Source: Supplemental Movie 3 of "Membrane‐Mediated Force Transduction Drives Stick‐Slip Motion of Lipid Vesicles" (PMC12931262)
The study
The authors enclose a single ferromagnetic particle (nominal radius 4 µm) in a synthetic giant lipid vesicle, spin it with a 10 mT rotating magnetic field, and test how a fluid membrane and the internal force affect each other. No cells are involved.

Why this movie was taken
It belongs to the experiments on membranes with two coexisting fluid phases. The vesicle is DOPC/DPPC/cholesterol, initially with two domains (Janus). A rhodamine lipid labels the liquid-disordered phase (bright); the liquid-ordered phase is unlabelled (dark). The particle can be faintly visible as a dark spot. The field turns about the x-axis, parallel to the BSA-coated substrate, at low frequency (2 Hz in the matching figure; not printed on the movie). Single-panel, greyscale epifluorescence; printed clock 0.0 to 595.2 s; scale bar 25 µm. The paper does not identify the bright spots inside or outside the vesicle.

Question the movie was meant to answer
What, if anything, happens to the membrane domains and their boundary while the enclosed particle is driven at low frequency?

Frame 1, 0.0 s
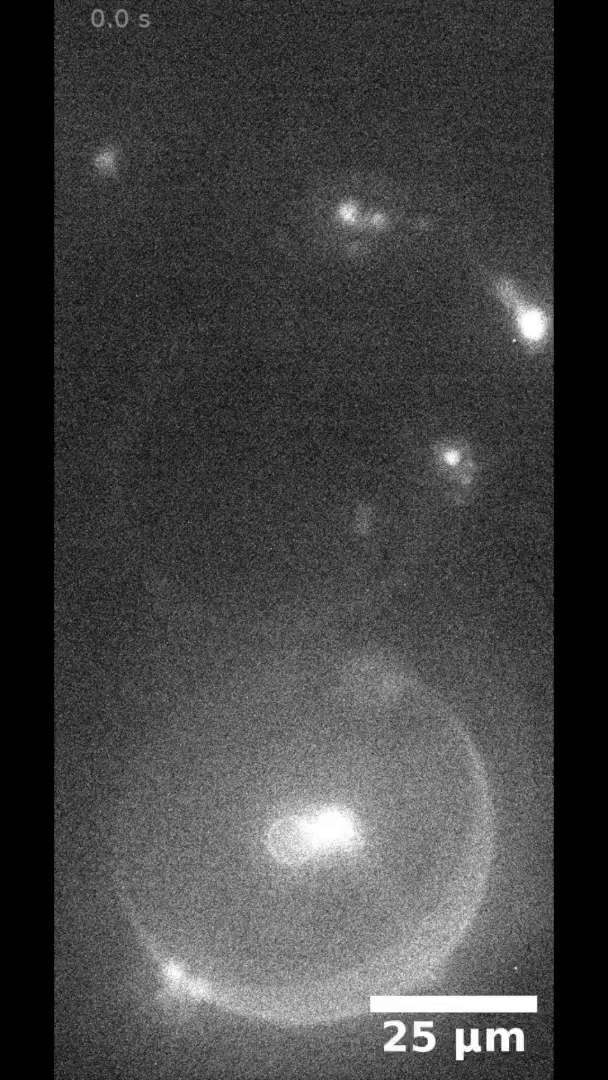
The system is a cell-free giant vesicle, a closed fluid bilayer around water and one ferromagnetic particle. DOPC-rich liquid-disordered membrane, which holds the rhodamine lipid, coexists with tightly packed liquid-ordered membrane rich in DPPC and cholesterol. Mismatch along their boundary costs energy, and this line tension normally merges domains until two large ones share a short, smooth border. The rotating field will turn the particle about an axis parallel to the substrate. Near the membrane it should roll and shear both the enclosed water and the lipids, which flow within the bilayer. The experiment asks whether that forcing can move, stretch or break up domains against line tension, which would tend to round and re-fuse them.

At this starting point the vesicle is nearly round, about 58 µm across, and seems still coarsely separated: labelled disordered membrane forms a continuous arc along the trailing edge and one flank, while the rest of the face is dim, so the ordered domain probably covers most of it. Out-of-focus fluorescence blurs the boundary, and one frame cannot show flow. I cannot pick out the particle securely; the ring about 7 µm wide beside a bright central mass could be a lipid-coated particle or an internal vesicle. The bright spots on the rim and outside are likewise unidentified, possibly lipid aggregates.

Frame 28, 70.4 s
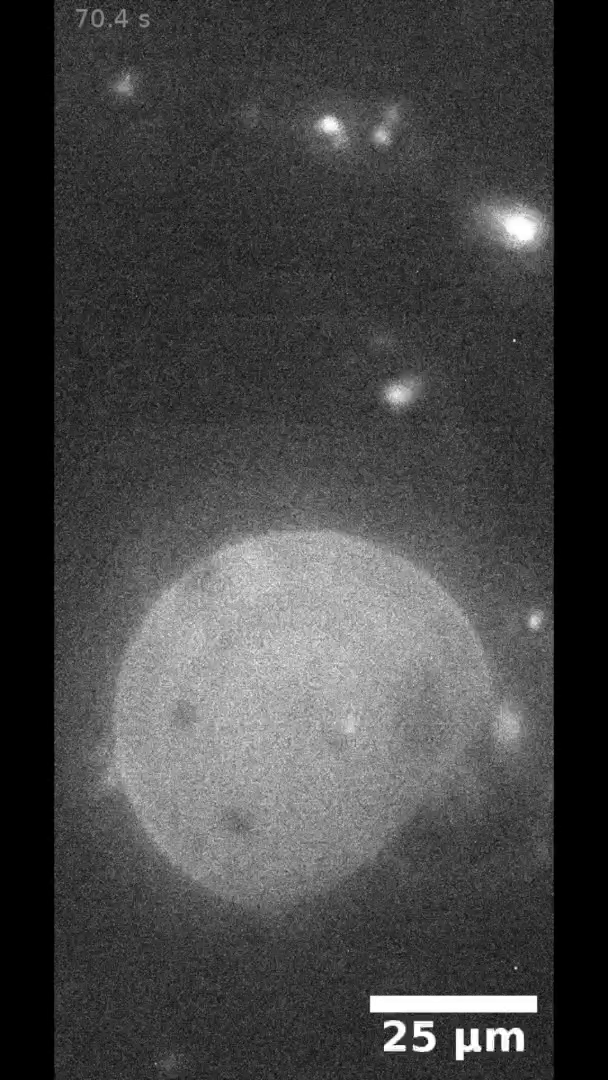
The driven membrane is turning over, carrying its domains around with it. The disordered phase grows from a crescent at the trailing edge to about half the visible face by 19 s, then nearly all of it by 45 s, while a bright deposit rides up the vesicle's side to its leading edge. This joint motion indicates transport rather than lipid conversion, probably driven by particle-induced flow. By 70 s an unlabelled region cuts into one trailing flank, suggesting the ordered domain is returning. A bright tag on that flank holds its place on the rim from 13 s, as membrane at one end of the rotation axis would. The vesicle also shifts about 16 µm forward, but outside spots move too, so not all of this is rolling.

At 19 s the boundary is wavy, so forcing may be bending it against line tension. Dark patches, probably ordered domains, travel within the disordered phase. Small ones enter from the trailing edge, so they formed out of view. The largest, 6–7 µm wide, first appears distinctly just behind the border at 19 s, beside a bulge; whether it had just pinched off or was a dark region seen at the trailing rim 6 s earlier cannot be told. It drifts toward the opposite flank as it moves forward, so the flow is not a simple turn. It narrows along the rim by 64 s, as a patch lying in curved membrane would, which argues against a shadow of the particle.

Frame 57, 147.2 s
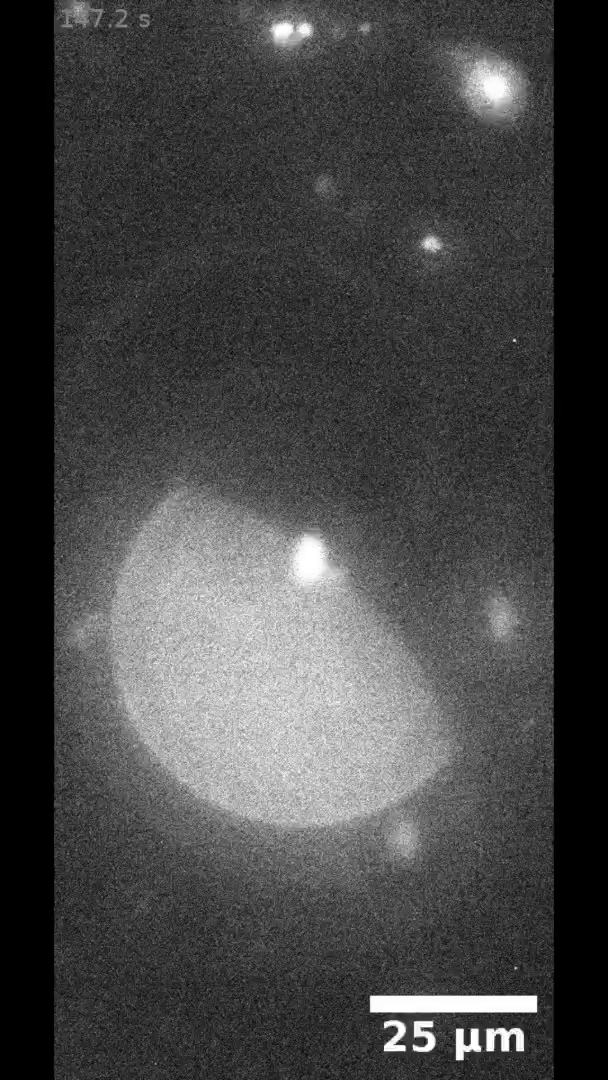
The membrane has completed about one turn with its two-phase layout intact. The ordered domain comes in from the trailing edge as the disordered domain leaves over the leading edge, and by 122 s only a disordered crescent remains on one flank. Disordered membrane then returns from behind, filling about two-thirds of the visible face by 147 s, much as it did after the start. A turn takes roughly two minutes, so at 2 Hz the field would turn hundreds of times faster, suggesting weak coupling through internal flow. The flank that stays labelled probably surrounds one end of the rotation axis; the tag that keeps its place on the opposite flank would mark the other.

The border is now single and mostly smooth, so line tension seems to withstand the shear. Two dark patches move forward inside the disordered domain, now veering away from the labelled flank rather than toward it, so the flow's direction changes with time. Near the leading edge at 109 s they are still separate from the border; none shows at 147 s, so they have probably passed to the hidden face, though merging there is possible. A bright deposit, possibly the earlier one, rides forward near the border. Several outside spots advance farther than the vesicle's roughly 14 µm, so this displacement cannot be credited to rolling.

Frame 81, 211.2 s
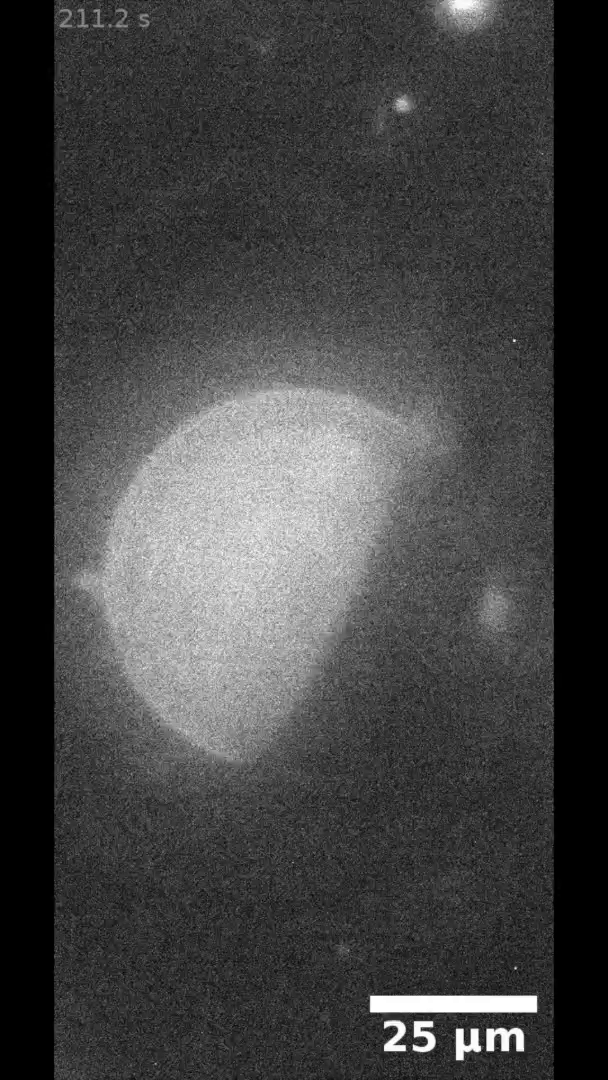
The membrane is well into a second turn, again carried past as two intact domains. The disordered domain spreads to a maximum near 166–179 s, against about 45 s on the first turn, so the pace is still roughly two minutes per turn. By 211 s the ordered domain has come in from the trailing edge along one flank, but the border is less oblique than on the first turn, about 27° from perpendicular to the axis. The border swings through this pass as a single smooth line, which fits line tension keeping it short. No small dark patches show, but those that left over the leading edge could lie on the hidden face, so their absence does not show that they merged. A small tag stays on the always-labelled flank, supporting a rotation-axis pole there.

The deposit crosses the leading edge by about 179 s and blurs, probably passing to the hidden face. A second bright spot travels from the trailing to the leading side of the opposite flank in about 13 s, at over 3 µm/s, faster than the border. If attached, it implies uneven membrane flow rather than rigid turning, but it may lie in the fluid just outside. The vesicle advances about 8 µm, and some free spots advance farther.

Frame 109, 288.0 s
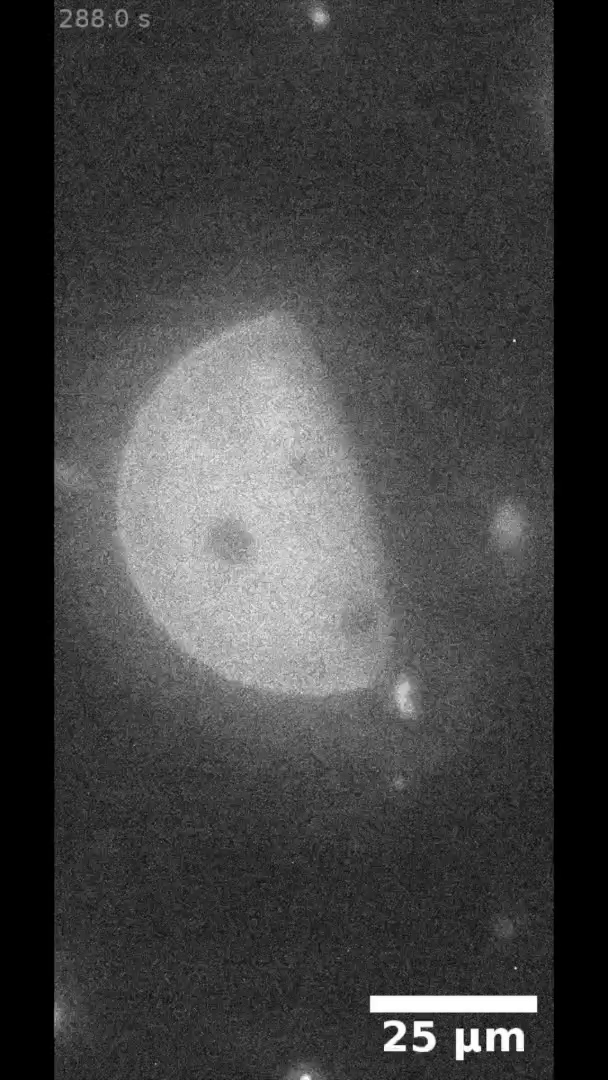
The membrane keeps circulating, but its two-domain layout now lies closer to the rotation axis. One turn earlier the disordered domain shrank to a crescent; this time it never falls below about half the visible face, and the border only swings from one tilt to the opposite. The disordered domain has thus probably drifted toward its pole, so that the border more nearly rings the vesicle across the axis and is less disrupted by the flow.

A blurred deposit travels from the leading edge backward over the ordered side, then appears sharp at the trailing edge by 288 s. That fits transport across the far, out-of-focus face while near-face features move forward.

Dark patches enter from the trailing edge from about 237 s, three by 288 s. They are probably small ordered domains, so not all of them have merged with the main one. The largest, about 6–7 µm, narrows along the rim as it comes in and rounds out toward the centre, as a patch lying in curved membrane would, which makes a shadow of the particle less likely. It moves more slowly than a rigid two-minute turn predicts, hinting at uneven flow. Whether these patches broke off on the hidden face is not visible.

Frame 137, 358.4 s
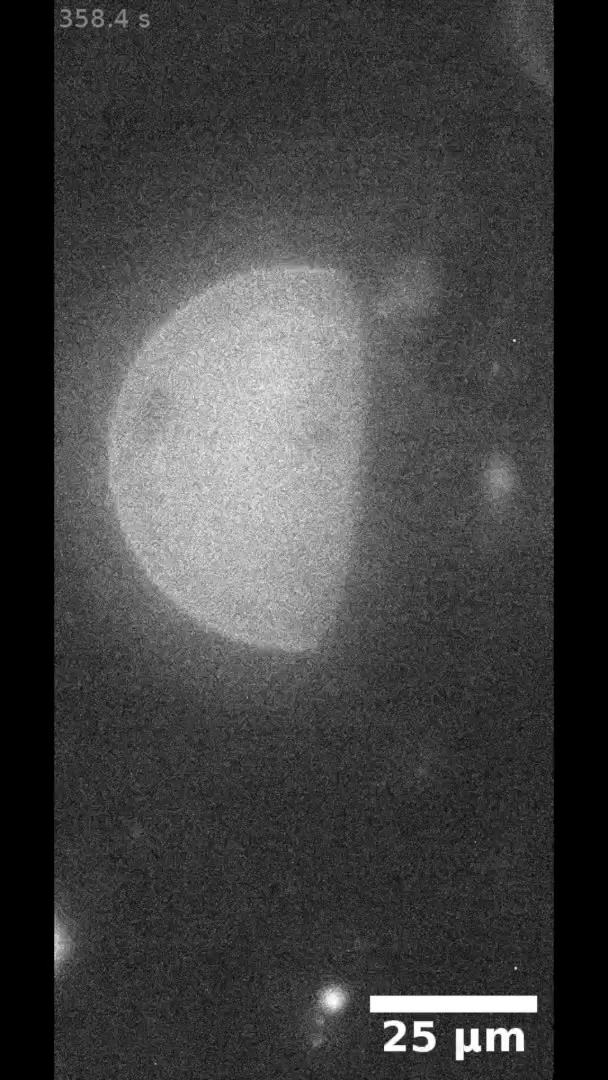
The membrane keeps circulating, but its two-domain layout is settling across the rotation axis. The disordered domain holds about 70% of the visible face throughout, and its border only swings from a modest tilt one way, through perpendicular to the axis near 320 s, to a slight tilt of about 6° the other way. The border stays single and smooth, supporting the disordered domain's migration to its pole, where flow runs mostly along the border and displaces it less.

The flow now looks clearly uneven. A dark patch near the border moves about 43 µm forward by 320 s, while the large patch nearer the labelled pole covers about 15 µm, slows and veers toward that flank. Rigid turning would give them similar speeds. The membrane is therefore probably shearing, perhaps in vortices driven by the particle. On the ordered side, the bright deposit crosses the near face in about 45 s, then blurs past the leading edge, so a single two-minute turn was too simple.

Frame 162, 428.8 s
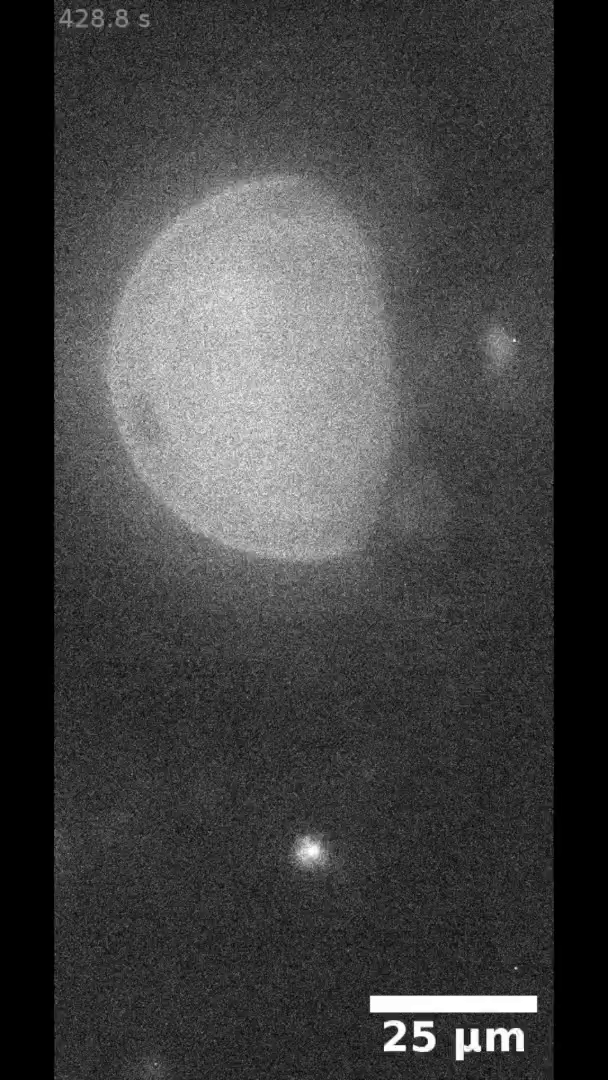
The disordered domain now appears nearly anchored around its pole while lipid circulates through it. Its border stays single and smooth: it straightens across the axis near 385–390 s, tilts about 7° the opposite way by 403 s, then swings back toward perpendicular and bulges about 5 µm toward the ordered side by 429 s. That is what a slightly oblique ring would do as it turns with the membrane, so flow now mostly runs along the border, and line tension keeps it compact.

The large dark patch, which had slowed and veered toward the labelled flank, now moves about 16 µm backward relative to the vesicle, mostly after 390 s. It barely moves relative to the substrate, but beside the rim it narrows to about half its length, as a disc lying in curved membrane would, so it is more likely an ordered domain than the particle's shadow. This may be the return limb of a surface vortex, or a domain rounding the pole onto the far face.

The blurred deposit returns rearward by about 45 µm relative to the vesicle, supporting far-face return flow. Outside spots advance 20–22 µm against the vesicle's 13–14 µm, so background drift still obscures any rolling.

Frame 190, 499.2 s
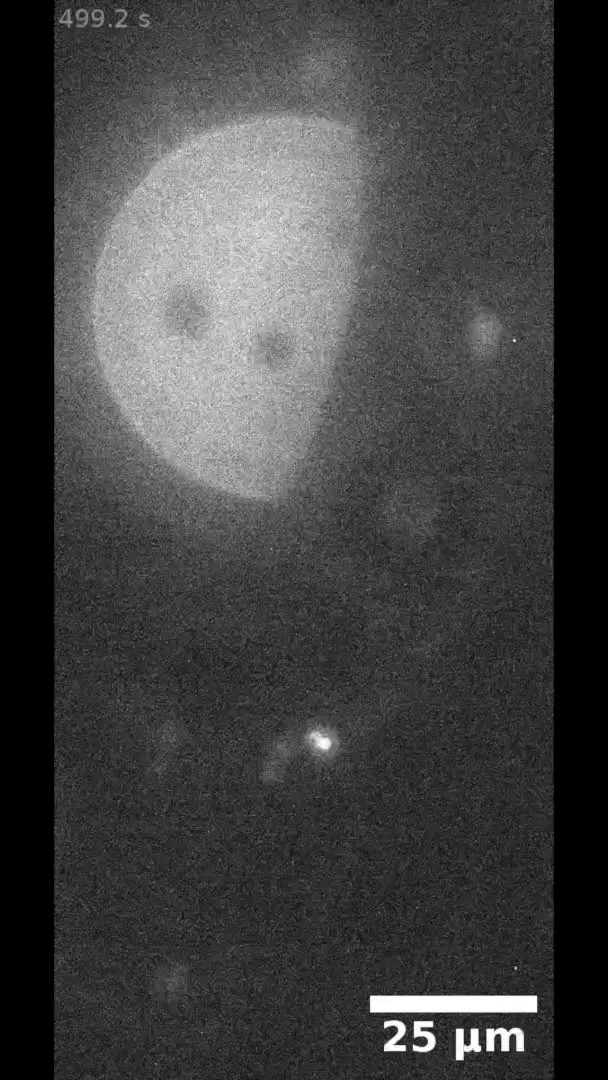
The membrane is shearing around a vortex near the labelled pole. The large dark patch that had drifted toward that flank and then backward stays in view, slips slightly farther back until about 460 s, moves inward by about 8 µm, then turns forward by about 10 µm relative to the vesicle. This nearly closed loop, about 200 s long, supports return flow on the near face over my alternative that the patch was rounding onto the far side. A second large patch enters from the trailing edge by 480 s. Nearer the border, it moves forward over twice as fast as the first, while a bright deposit just across the border goes faster still, nearly 3 µm/s. These patches are probably ordered domains.

The main border stays single and smooth, its bulge flattening as its tilt reverses. The tilt reaches about 12°, roughly twice its previous swings, so the domain is not settling steadily; its border still wobbles as the membrane turns. Line tension and flow around the pole probably hold the disordered domain together, but its small ordered inclusions have evidently not all merged with the main ordered domain.

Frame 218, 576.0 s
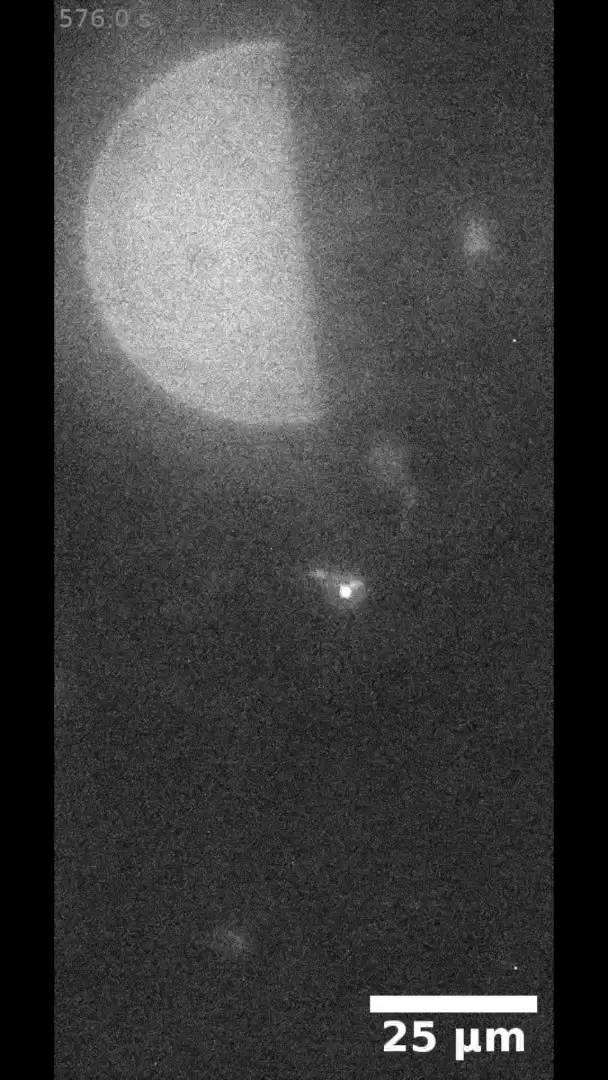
The membrane still circulates around an intact labelled domain, with flow fastest toward the border. The ordered patch nearer the border, probably a small domain, moves forward about 26 µm relative to the vesicle in 26 s and passes the leading edge by about 538 s. The large patch nearer the pole moves only about 9 µm in that time, then slows, veers toward the labelled flank and is lost at the rim after about 570 s. Its narrowing there fits foreshortening on curved membrane rather than a particle shadow. By about 506 s this patch had returned to within about 1 µm of where it lay near 301 s, closing one near-face loop, but it then runs wider, reaching the rim some 8 µm farther forward than on the previous lap. It may be spiralling outward or rounding onto the far face.

The main border stays single and smooth, passing perpendicular to the axis near 557 s before tilting the other way, as an oblique ring would. The inclusions leave view without visibly merging, so a clearer face does not show they have fused. Fainter, smaller patches follow from the trailing side.

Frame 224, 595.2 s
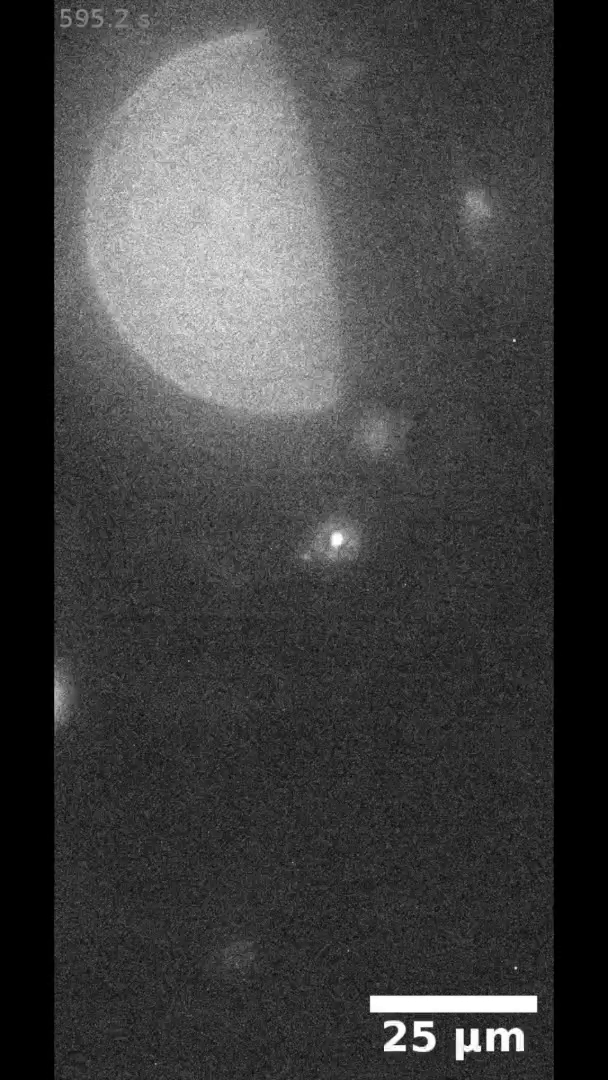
The disordered domain ends the recording intact and centred near its pole, with the membrane still circulating through it. Its border tilts further from perpendicular, from about 7° to 12°, and bows slightly toward the ordered side, as an oblique ring would while turning. The faint small patch inside it creeps about 2 µm forward by 582 s and then cannot be followed, so its fate is unknown.

Over ten minutes of low-frequency driving the domains have reoriented without the main pair dispersing: a border once swept past with each turn now only wobbles across the axis. The wobble has not died away, since this tilt is larger than the 6–7° swings near 350–400 s. Flow probably does the reorienting, while line tension keeps the border short.

The vesicle advances under 2 µm while nearby outside spots move 4–8 µm forward, but a distant one moves about 2 µm backward. Uniform background drift, which I suggested earlier, therefore cannot explain everything; local flow around the vesicle probably contributes.

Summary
The system is a cell-free fluid bilayer enclosing water and a magnetic particle. Liquid-disordered membrane holds the rhodamine lipid, and liquid-ordered membrane excludes it. Torque from the field probably turns the particle, which drags the enclosed water and nearby lipids, while line tension keeps the domain boundary short.

From 0 to about 211 s the membrane circulates and carries both domains past the visible face. The disordered phase spreads over nearly all of that face near 45 s, shrinks to a crescent by 122 s, and peaks again at 166–179 s. The border is wavy at 19 s but single and smooth by 147 s. Between 211 and 288 s the pattern changes: the disordered domain never falls below about half the face, centred near one pole of the rotation axis. From then to 595 s it covers roughly 60–75% of the face and its border only wobbles across the axis, while small dark patches and bright deposits keep moving at unequal speeds. The membrane therefore shears rather than turning rigidly, and the main domains stay intact.

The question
The movie answers this partly. It clearly shows that the two large domains persist and reorient. The border's greatest tilt from perpendicular to the axis falls with each half-turn, from nearly 60° at about 100 s to 27° at 211 s, 15° at 288 s and 6–7° at 350–400 s. It then regrows to about 12° near 500 s and again at the end, so the layout holds near the axis without settling completely. The wobble repeats about every 130–170 s, close to the first turn's two minutes, and patches keep moving, so circulation has not stopped. The simplest reading is that flow moves the border until most flow runs along it, while line tension keeps it short.

The cause is less certain. This is one vesicle seen from one face, without a field-off period or a securely identified particle, and small domains could break off or merge out of view.

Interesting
1. Small dark patches persist inside the disordered domain (two at 499 s), and the largest stays 6–7 µm wide whenever it is seen. If they are ordered domains, membrane flow or curvature-based repulsion may delay their fusion with the main ordered domain. I am fairly confident they are domains, because the large one narrows at the rim as a disc in curved membrane would, unlike a particle's shadow. An ordered-phase dye with simultaneous brightfield would test this.

2. Near-face speed rises across the vesicle: patches near the labelled pole move at about 0.4 µm/s, those near the border at about 1 µm/s, and deposits on the ordered side at 1–4 µm/s. The large patch closes one loop on the near face between about 301 and 506 s, then runs wider. This supports a surface vortex near the pole. I am fairly sure of the uneven flow and moderately sure of the vortex, which rests on one patch. Tracking membrane-bound beads over both faces would map the flow.

3. Outside spots often advance farther than the vesicle, but a distant one moves backward at the end. The membrane may be pumping outside fluid, on top of drift. My confidence is low. Tracer beads, with field reversal and field-off controls, would separate these.

